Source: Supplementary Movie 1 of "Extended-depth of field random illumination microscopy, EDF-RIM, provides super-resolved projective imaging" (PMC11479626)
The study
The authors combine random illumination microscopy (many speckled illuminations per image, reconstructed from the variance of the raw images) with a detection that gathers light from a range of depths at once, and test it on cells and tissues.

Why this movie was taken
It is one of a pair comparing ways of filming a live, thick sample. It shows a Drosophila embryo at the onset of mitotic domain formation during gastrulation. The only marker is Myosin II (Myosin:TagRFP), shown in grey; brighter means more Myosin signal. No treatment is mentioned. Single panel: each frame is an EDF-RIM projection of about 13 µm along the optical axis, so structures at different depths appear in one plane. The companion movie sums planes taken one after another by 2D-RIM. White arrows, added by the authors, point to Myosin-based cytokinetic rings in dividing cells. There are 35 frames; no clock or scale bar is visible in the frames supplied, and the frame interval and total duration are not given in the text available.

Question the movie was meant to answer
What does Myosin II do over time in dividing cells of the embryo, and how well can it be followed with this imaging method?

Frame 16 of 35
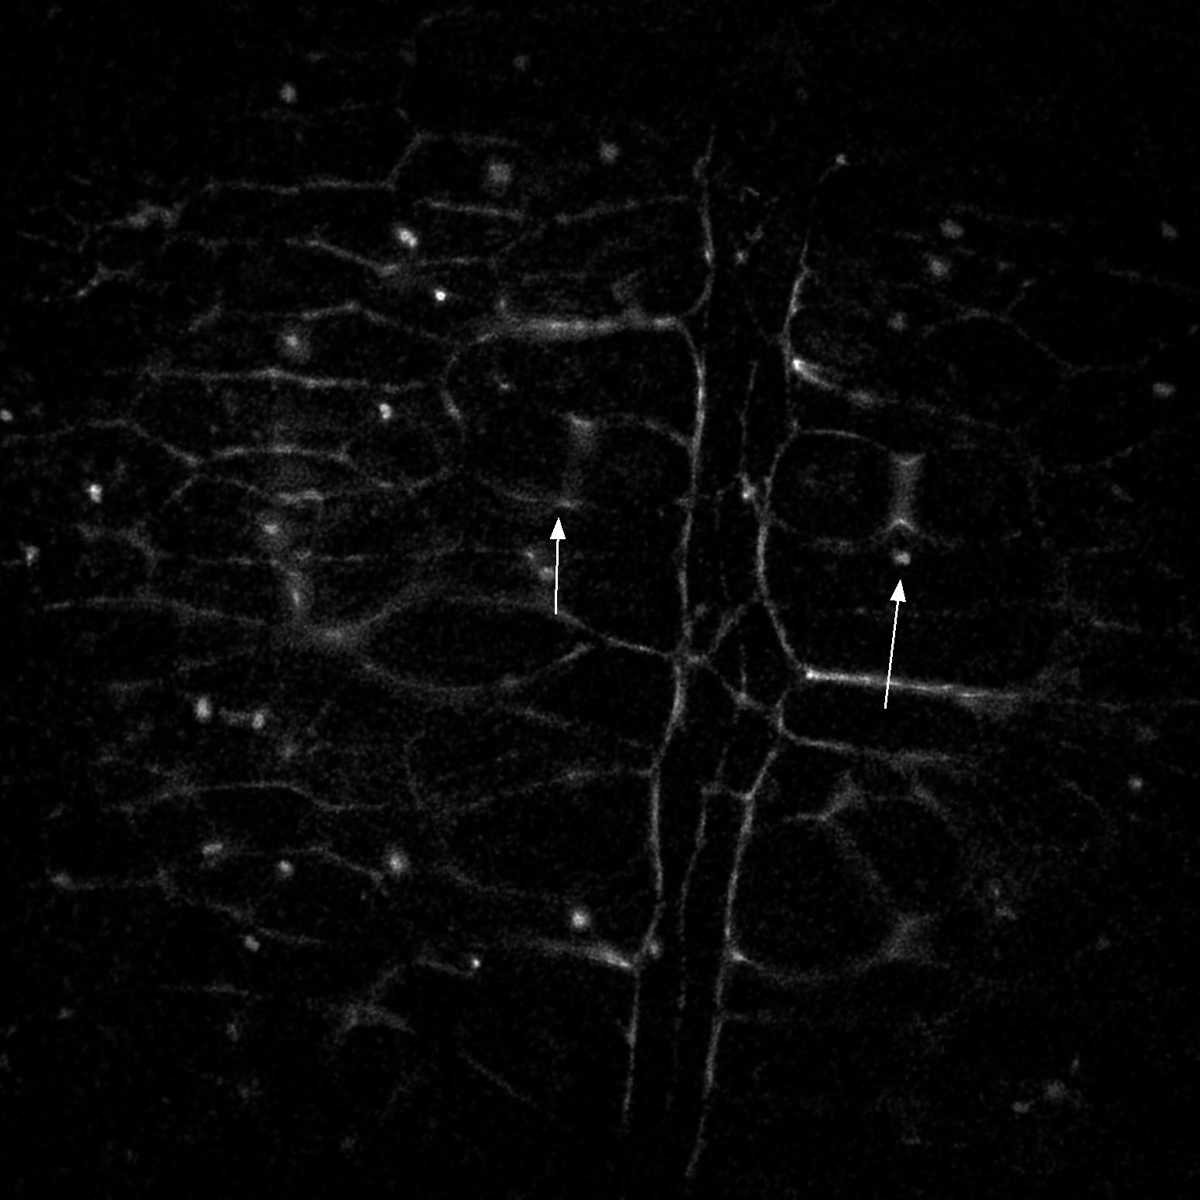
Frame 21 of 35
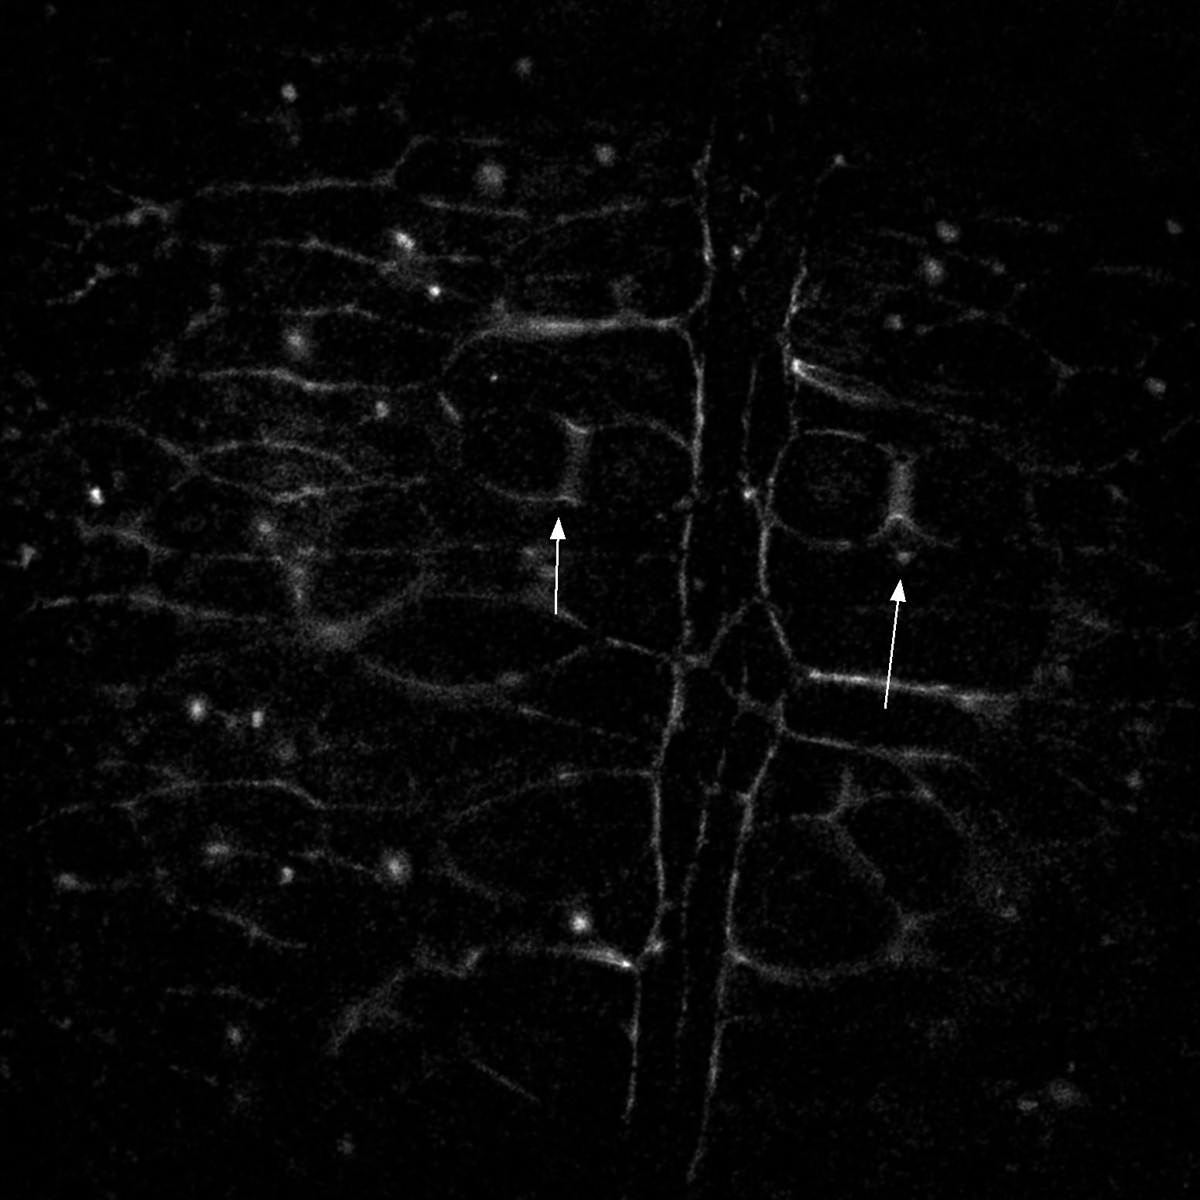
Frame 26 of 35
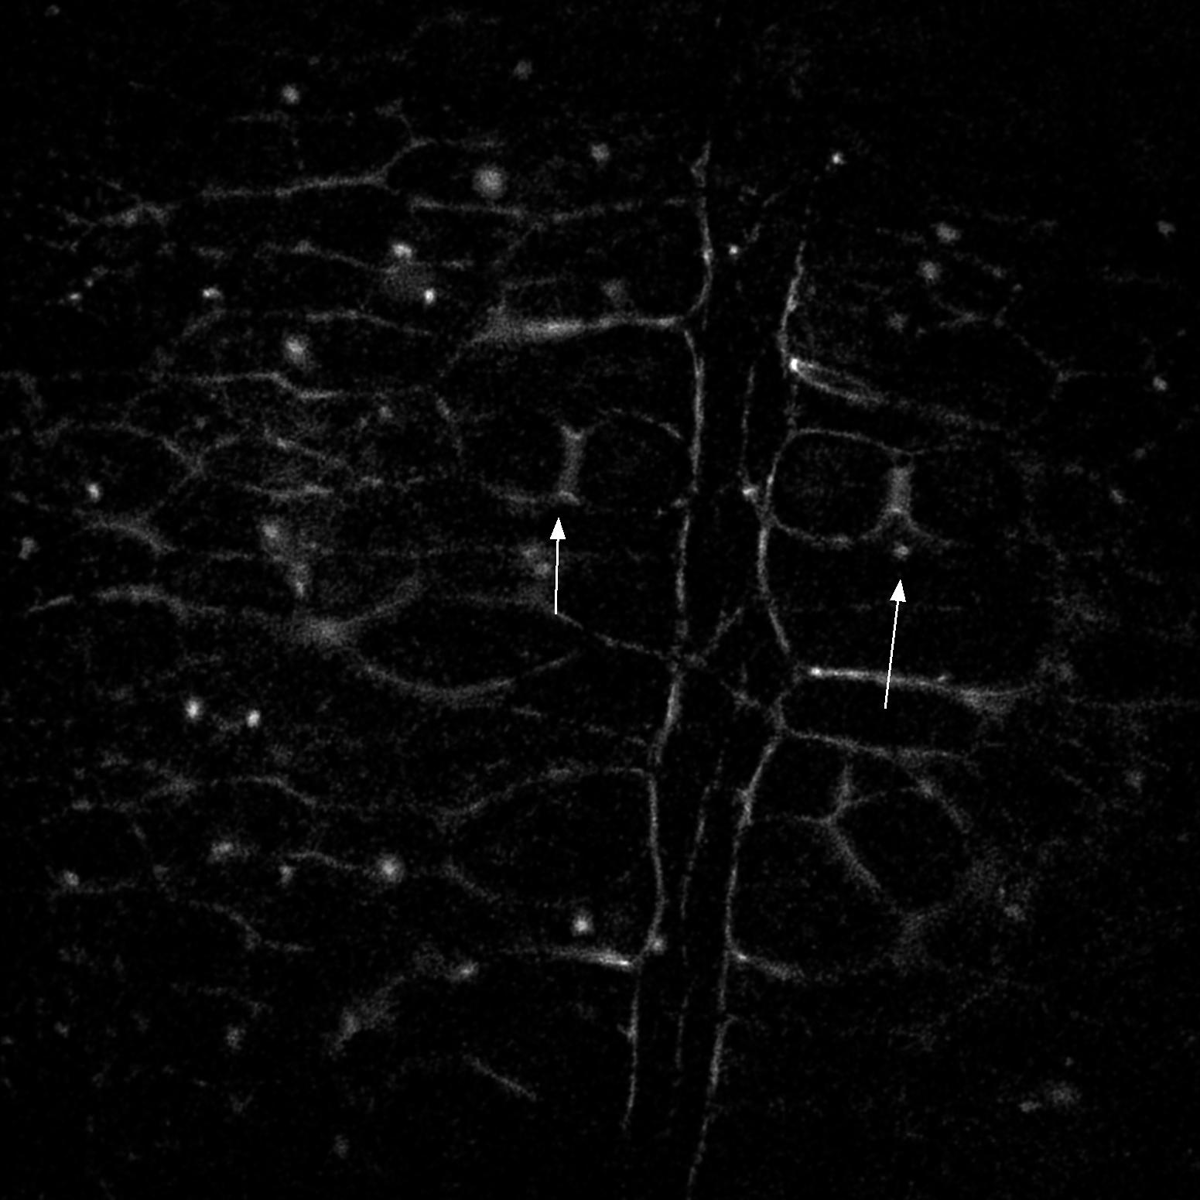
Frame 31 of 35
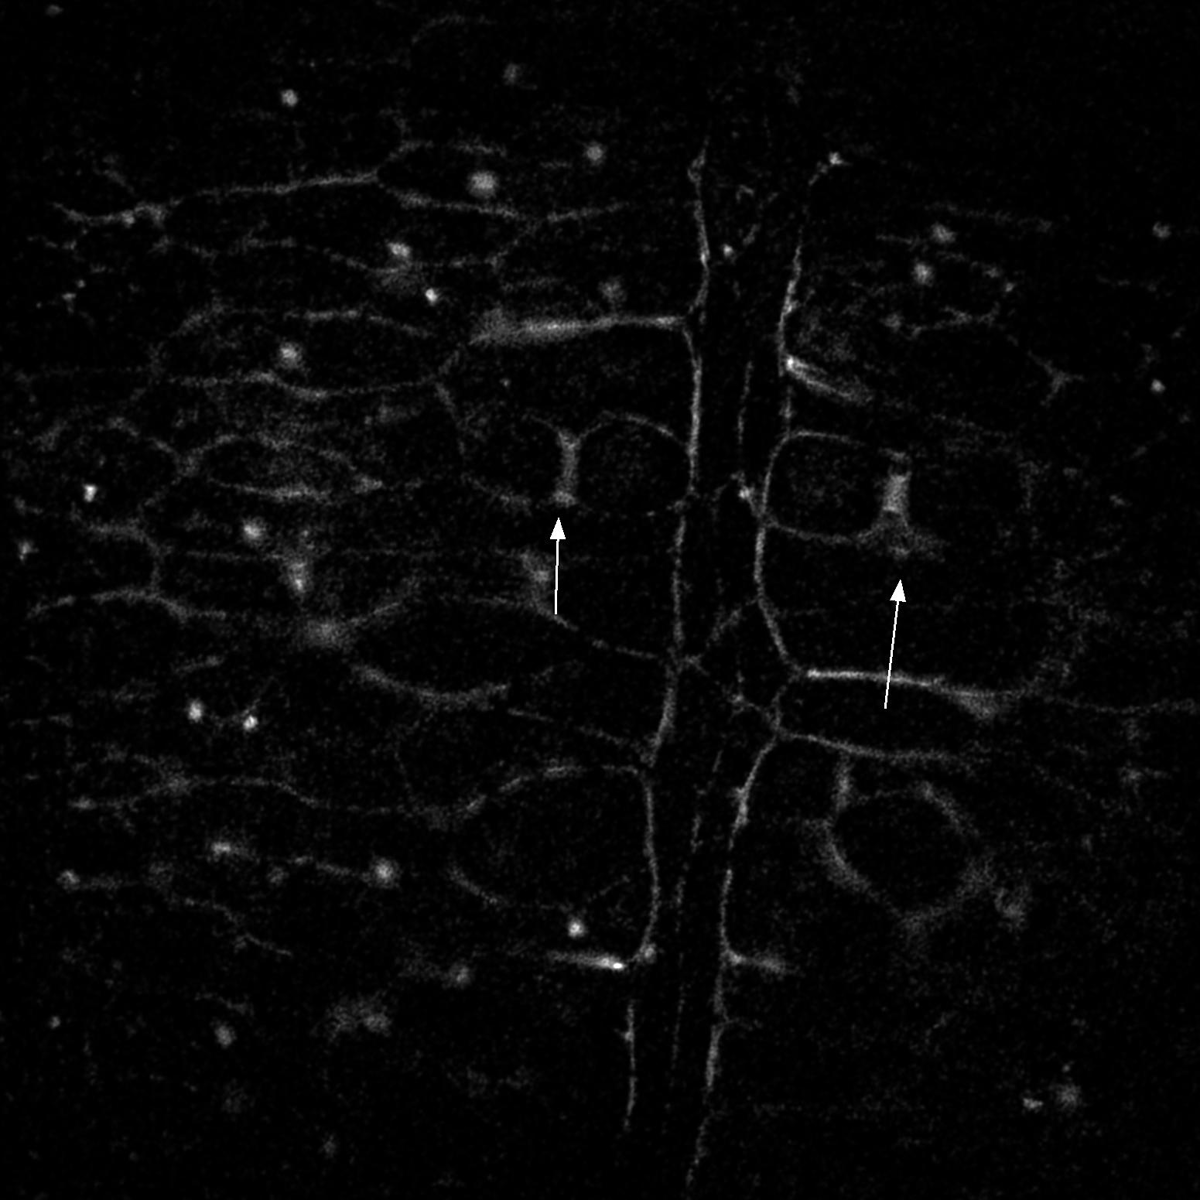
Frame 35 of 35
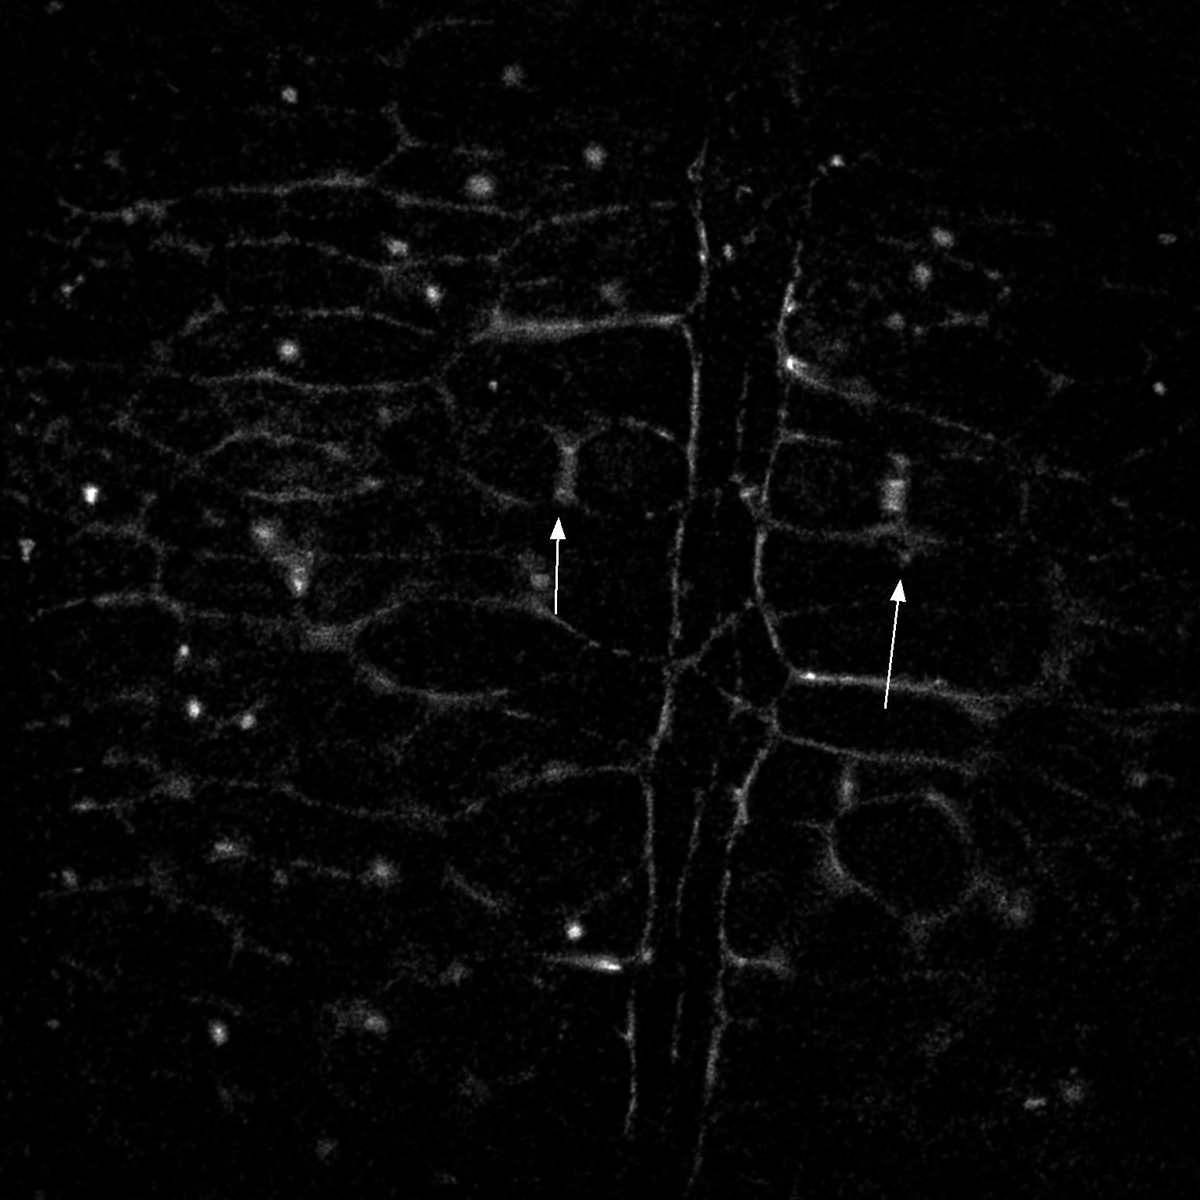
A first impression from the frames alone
The ring parts from the surrounding cortex before it closes, first on the far side and then on the arrow side, and the outer contour flattens back. Seen: a dark gap opens at the far end of the Myosin band around frames 21-26 and the far notch returns to a nearly smooth line. The arrow-side chevron stays attached and sharp, then flattens with its own gap by about frame 33. Known: adherens junctions can locally disengage at the furrow in other Drosophila epithelial divisions. Inference: each side may release at its own tension threshold, so the two sides of one furrow act as two adhesion-rupture tests within one cell. The recoil suggests stored tension. The left ring stays joined to the cortex even at about a third of its starting span, so release may not follow ring size alone. A basal or oblique path of the ring in the 13 µm projection could mimic the gap.

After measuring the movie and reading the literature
Dividing cell's ring separates from its outline, side by side
In one dividing fly-embryo cell, a dark gap opens between the tightening Myosin ring and the cell's outline, clearly on one side and then, about half a minute later and less clearly, on the other; this fits a known way in which dividing epithelial cells let go of their neighbours, but Myosin alone cannot prove it.

What cannot be tested comes first. To say that a dividing cell lets go of its neighbour one needs a membrane or cadherin marker and depth. This movie has Myosin only, flattened over about 13 µm. It can show that two Myosin signals separate, not that membranes do.

That separation is real in one cell. With one test at all four furrow ends of the two marked cells, a gap appears at 2 of 4 ends, both in the right-hand cell. At its far end, ring edge and notch form one peak until frame 19. From frame 21 the ring goes on to y 484 while the outline stays at y 450-457, with the space between near background until frame 32. The ring is then 49 of its first 115 pixels. The apex shifts back by about 12 pixels and the flank by about 8, but a notch of 7-9 remains.

Several measurements go against a clean break. Faint walls flank the hole, so the ring stays linked to the outline. The outline brightens in place and the gap partly refills by frame 35. At the arrow end the split passes consistently only from frame 33, is shallow, and has a stray pass at frame 24. By eye it begins at about 31. The order, far side first by 30-36 s, therefore rests on one cell. The left ring splits at neither end (0 of 2), although it closes to 42 of 109 pixels. In the companion movie one ring ends apart from the outline, one side only, too slowly sampled for order.

The likeliest reading is known adhesion disengagement at the furrow. The nearest paper I opened describes a disengagement threshold, its delay by extra E-cadherin in early embryos, and unequal Myosin on the two sides of some divisions (PMC10959524). The paper that named the process (Guillot and Lecuit, 2013) had no open copy. What is left as possibly new is only the measured delay between sides. A ring sliding below the junctional plane remains a serious rival. Separate tension thresholds for each side are untested.

The source paper plots the diameter of what appears to be this ring (Fig. S3D) and shows stills, with no mention of separation. Interest is low. Many cells imaged in volume with E-cadherin would decide it.

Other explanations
1. Depth projection (about 25-30%): a ring below or oblique to the junctional plane is laid beside the junctional line by the ~13 µm projection. For: depth is collapsed, the outer line brightens in place, the arrow-side band is diffuse. Against: one shared apex until frame 19 and a neck linking ring and outline. Needs volumes; not testable. It can coexist with disengagement.
2. Myosin redistribution with membranes still joined (about 10%). For: outer line rises from 18-39 to 65, hole flanked by faint walls. Against: apex and flank shift outward 8-12 px.
3. Noise, drift or reconstruction artefact: under 2% for the far gap (seen in 15 consecutive frames, absent at both left ends with the same test); about 10% for the arrow gap before frame 33.

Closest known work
Nearest opened: PMC10959524 (opened), pupal notum. Same: ring strength, neighbour Myosin and adhesion set a 'threshold of disengagement'; E-cad overexpression delays it in early embryos (citing Guillot & Lecuit); the two sides of one division can differ (asymmetric Myosin in 8 of 37 wild-type divisions, 17 of 29 next to an aka mutant neighbour). Differs: in the passages read, no timing of one side's gap against the other. Left as new: only that timing, in one cell.
Guillot & Lecuit 2013 Dev Cell, 'Adhesion disengagement uncouples intrinsic and extrinsic forces to drive cytokinesis in epithelial tissues': no open copy found, NOT opened. Probably the same phenomenon; it may already show unequal release.
PMC11772804 (opened): follicle cytokinesis, ring constriction; no release timing in passages read. PMC5361196 (opened): Xenopus cadherin tension, states junctions anchor the ring in Drosophila. PMC9730121 (opened): abscission review, cites neighbour influence.

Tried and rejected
Drift, splicing and bleaching. Fixed-column kymograph replaced by one that follows the band. First left-ring trace was contaminated by the drawn arrow (constant peak at y 536) and was re-measured. Arrow-side ridge tracing gave scattered values. My earlier arrow-side onset of frame 30-31 is widened to 31-33 after the matched test. A lower-right outline is not clearly a closing ring and is not counted.

